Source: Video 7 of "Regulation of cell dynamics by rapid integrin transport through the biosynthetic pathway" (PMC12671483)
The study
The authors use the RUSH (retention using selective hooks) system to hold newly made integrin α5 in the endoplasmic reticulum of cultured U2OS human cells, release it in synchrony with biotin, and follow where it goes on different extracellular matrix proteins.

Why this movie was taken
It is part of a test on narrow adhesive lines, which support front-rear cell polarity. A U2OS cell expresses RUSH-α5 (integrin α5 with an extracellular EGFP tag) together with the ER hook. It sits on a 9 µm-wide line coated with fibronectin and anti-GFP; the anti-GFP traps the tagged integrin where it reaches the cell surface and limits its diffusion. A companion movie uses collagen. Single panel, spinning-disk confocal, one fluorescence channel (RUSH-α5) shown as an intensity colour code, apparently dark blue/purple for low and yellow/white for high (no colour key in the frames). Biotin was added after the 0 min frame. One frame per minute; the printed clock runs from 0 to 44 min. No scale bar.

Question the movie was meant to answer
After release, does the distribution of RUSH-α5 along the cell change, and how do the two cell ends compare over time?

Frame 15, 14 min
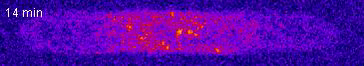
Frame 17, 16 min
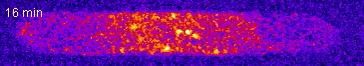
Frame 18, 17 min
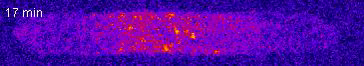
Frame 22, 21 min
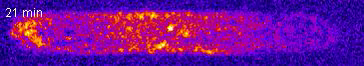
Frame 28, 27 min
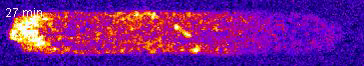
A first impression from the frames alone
Internal α5-rich sites shift together toward one end as that end starts to load. Seen: between about 16 and 25 min several bright spots on both sides of the cell axis end up about 2-4 µm closer to the loading end (rough estimate, taking cell width as 9 µm). These include the trailing central focus, the leading focus more weakly, and two spots on one lateral edge. Most of the shift falls at about 18-24 min, when tip signal rises steeply. Neither outer margin moves by that amount: the loading margin advances under 1 µm over these minutes and the dim margin stays put, so a stage jump does not explain it. Afterwards the spots hold nearly still, and the leading focus even drifts back by about 1 µm. The notes treated these moves as separate (a drifting focus, one edge spot). Inference: the whole endomembrane/cell-body compartment may move toward the new front inside an almost static outline, or ER exit sites are pulled by a shared flow or microtubule rearrangement. If so, the cell reorganizes internally when surface delivery begins, which supports a front without rear retraction. Alternative: different spots appear and vanish, which mimics motion.

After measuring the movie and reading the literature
A few integrin spots move, not in step
In the one cell filmed on a fibronectin line, four of nine tracked integrin spots travel about 2.5-5 µm toward the end that is filling with new integrin, but they do so at different times and no shared shift of the cell interior could be detected, which fits ordinary traffic of individual organelles.

Two things could not be tested: there is no organelle or nuclear marker, and only one cell was filmed on a fibronectin line. Every count below is from that cell unless stated.

The first reader proposed that internal integrin-rich sites shift together toward the end that begins to load, perhaps because the cell interior moves inside a static outline. Motion of individual spots is real; a common shift is not supported.

Four of nine tracked spots move toward the loading end. The clearest sits on the lower edge until frame 21, then travels about 5 µm in four to five minutes through every intermediate position. A third central focus moves about 3 µm and merges with its neighbour. A lower-edge cluster moves about 2.5 µm, with less certain identity. The brightest central focus drifts left from about frame 9, before loading, and turns back after frame 23. Five spots show no clear move, and the apparent shift on the opposite edge is one spot brightening while another dims.

Interior texture shows no lasting shift, and imposed shifts of 1-3 µm would have been detected. A brief leftward offset of up to 0.5 µm appears at frames 18-21 and disappears. Texture also resembles that of the first frames, so it may include immobile basal signal; movement of a deeper cell body is unlikely but not excluded.

Some measurements favour the first reader. All four clear movers go the same way (p=0.125, post hoc), three overlap in time around frames 18-23, and the average over all maxima is 2-3 pixels left. Without the named movers it is -0.7 or -2.1 pixels depending on filtering, and this window does not stand out from others. Still edge spots might be adhesions.

One premise needs correcting: the loading margin advances about 1.9 µm in the window and about 3.3 µm before it, while the dim end stays. Protrusion therefore preceded both loading and most spot movement, consistent with the paper's description of a predominantly protruding edge.

On collagen both tracked spots move right with the advancing right end although the left is slightly brighter, with a stage jump nearby. On unconstrained fibronectin, 12-16% of puncta move over 2 µm in eight minutes with little common direction.

The simplest account is individual pre-Golgi or Golgi elements on their own tracks; cause and identity are inferred. Such distances, mostly toward the Golgi, are known for ER exit sites (PMC7390636). What remains new is a possible frontward bias in one cell. The source figures opened measure end intensity or show puncta, not spot displacement.

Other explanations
1. Partial frontward bias of some organelles, about 20%. For: shared direction, overlap around f18-23, front advancing about 3.3 µm before loading, and Video 8 spots moving toward an advancing end. Against: A starts early and reverses; one FN cell; p=0.125.
2. Whole endomembrane or cell-body translocation, about 8%. For: transient 1-2 px left texture offset at f18-21; ER-dense shoulder (0.9 level) drifting left from 232 to about 205 px; possible immobile basal texture hiding deeper movement. Against: offset returns to zero and is far below 2-4 µm; most of the shoulder drift precedes f16 and ER emptying explains it equally; staggered onsets.
3. Spots replaced in place, about 7% as the main account. It holds for the E/F pair and perhaps C; excluded for D by its passage through intermediate positions.
4. Stage drift or focus: negligible as main cause; full-interior offset at most about 0.8 px in f16-26 and dim margin fixed. Brightness flicker makes intensities approximate.

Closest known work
Nearest: PMC7390636 (opened by keyword). COPII-labelled ER exit sites making long moves travel about 5 µm on average along microtubules by ER sliding, 73-74% toward the Golgi; RUSH cargo then leaves for the Golgi. Same: distance, and direction for D and K. Differs: no lines or integrin, 5 s sampling, maximal speed about 0.5 µm/s. Left as new: only that 4 of 4 clear movers went toward the loading end in one line cell.
PMC8963884 (opened by keyword): in RPE1 cells the nucleus-Golgi axis aligns with migration and protrusion precedes polarized trafficking by about 20 min, with RUSH-SPI collagen X. Same: protrusion before directed delivery. Differs: slower axis reorientation, no dispersed spots tracked.
PMC6605799 (abstract only): RUSH exocytosis hotspots beside focal adhesions; concerns delivery, not organelle displacement.

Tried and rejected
- First tracker let B jump onto A and truncated its list; redone with a smaller search radius.
- Fixed-threshold margin rises with brightness and failed in dim frames; replaced by local half-maximum.
- First texture correlation included lateral edges, which favour zero shift; redone on interior rows with clipped spots and tested with imposed shifts.
- All-maxima tracking: bright-spot mean dx -3.8 px (f8-16, 3 left/2 right), -8.0 (f16-25, 4 left/0 right), -2.0 (f25-34, 1 left/0 right). The f16-25 result favours the first reader, but it largely reflects the named movers and depends on seeding.
- Literature searches found no report of dispersed secretory spots shifting together as a front loads; the search matches titles and abstracts only.
- Not run: nuclear or organelle markers, faster sampling, nocodazole or blebbistatin, a second FN-line cell.

